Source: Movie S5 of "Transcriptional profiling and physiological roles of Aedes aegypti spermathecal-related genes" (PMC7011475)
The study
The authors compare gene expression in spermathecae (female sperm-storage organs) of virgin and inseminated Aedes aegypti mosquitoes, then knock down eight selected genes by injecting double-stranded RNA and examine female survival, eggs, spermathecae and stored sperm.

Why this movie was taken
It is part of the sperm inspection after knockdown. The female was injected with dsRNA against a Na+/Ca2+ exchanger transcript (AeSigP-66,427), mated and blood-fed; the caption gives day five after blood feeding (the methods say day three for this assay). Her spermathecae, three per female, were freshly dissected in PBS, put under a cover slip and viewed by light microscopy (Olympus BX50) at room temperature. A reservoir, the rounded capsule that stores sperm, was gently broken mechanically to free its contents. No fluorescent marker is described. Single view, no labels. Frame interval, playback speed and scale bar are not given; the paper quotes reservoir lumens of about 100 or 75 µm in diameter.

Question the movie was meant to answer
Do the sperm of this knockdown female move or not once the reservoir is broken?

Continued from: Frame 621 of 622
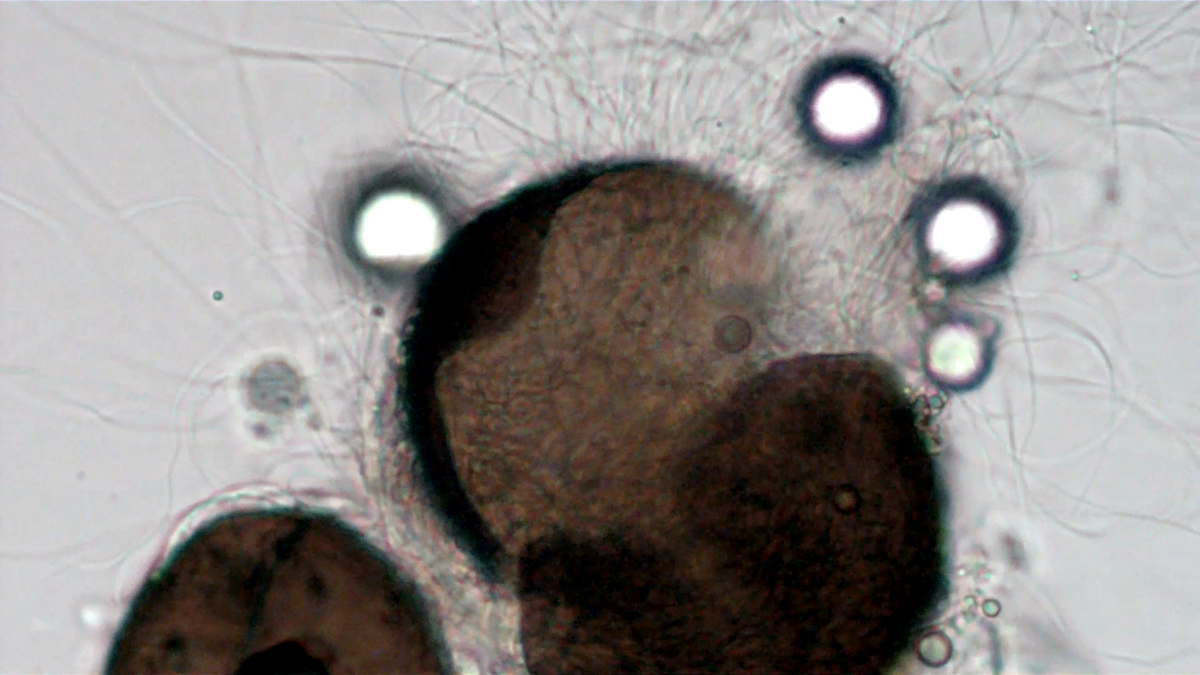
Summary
An Aedes aegypti female stores sperm in hard cuticular reservoirs, where her secretory cells probably help keep them alive. At frame 1, one reservoir of this dsRNA-treated female is already broken, and abundant long sperm fill the gap and fan into the PBS. Two kinds of movement follow. The first is slow: loops beyond the neighbouring capsule rearrange strongly until about frame 170, including one abrupt shift at frames 73 to 81, then keep nearly the same layout to frame 621. Uncoiling and weak flow probably contribute to it. The second is fast: a few tails flick every few frames from the first interval to the last, each with its own rhythm, while the capsules stay still. Dynein-driven bending on retained ATP is the likeliest cause.

At the breach, an arch appears by frame 107 and fades by 213, but the mass stays packed and shows no fast beat. On the opposite side, one tail held at the debris swings outward and down between about frames 350 and 440. No capsule contracts and no burst of sperm is released. The recording gives no real-time scale.

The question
Yes, some sperm of this female move after the reservoir is broken; most show no visible beat. The movie answers this well for motility being present, not for its being normal. Rhythmic flicking is local, differs between tails and has no counterpart in the capsules, so flow or vibration is a poor explanation. Drift, elastic recoil and focus changes probably explain part of the slow reshaping. In the paper's other movies, sperm in intact reservoirs of a control female churn one day after mating, whereas in females with this knockdown they look nearly still at one day and at five days after blood feeding. Breaking the reservoir here may therefore have revealed, or restored, beating in some cells. Different females and days, and no broken-reservoir control, prevent blaming the exchanger.

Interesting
First, few freed tails beat while sperm behind the thinned wall and in the fan change only slowly. Confinement may hold sperm quiet, dilution into PBS may activate them, or many may be impaired. Sperm are usually quiescent until activated [PMC9934393]. My confidence in the contrast is moderate, in its cause low. Releasing control sperm the same day, with a viability stain, would separate these.

Second, a beating tail's rhythm drifts smoothly over hundreds of frames: the tail at the breach edge changes steadily, and the straight tail beyond the capsule changes its own rate separately. Changing ATP, calcium or tension could do this. Whether each slows or speeds up cannot be settled, because the rhythm is fast relative to the frames examined. High-speed imaging with calcium varied in the bath would test it.

Third, small rapid flicks ride on wide, lasting curves. In Culex, a small short wave superimposed on a large long one is a known sperm waveform [PMC9934393]. The likeness is suggestive only, because no wave could be followed along a tail. Tracing diluted single sperm at high frame rate would show whether Aedes uses the same double wave.

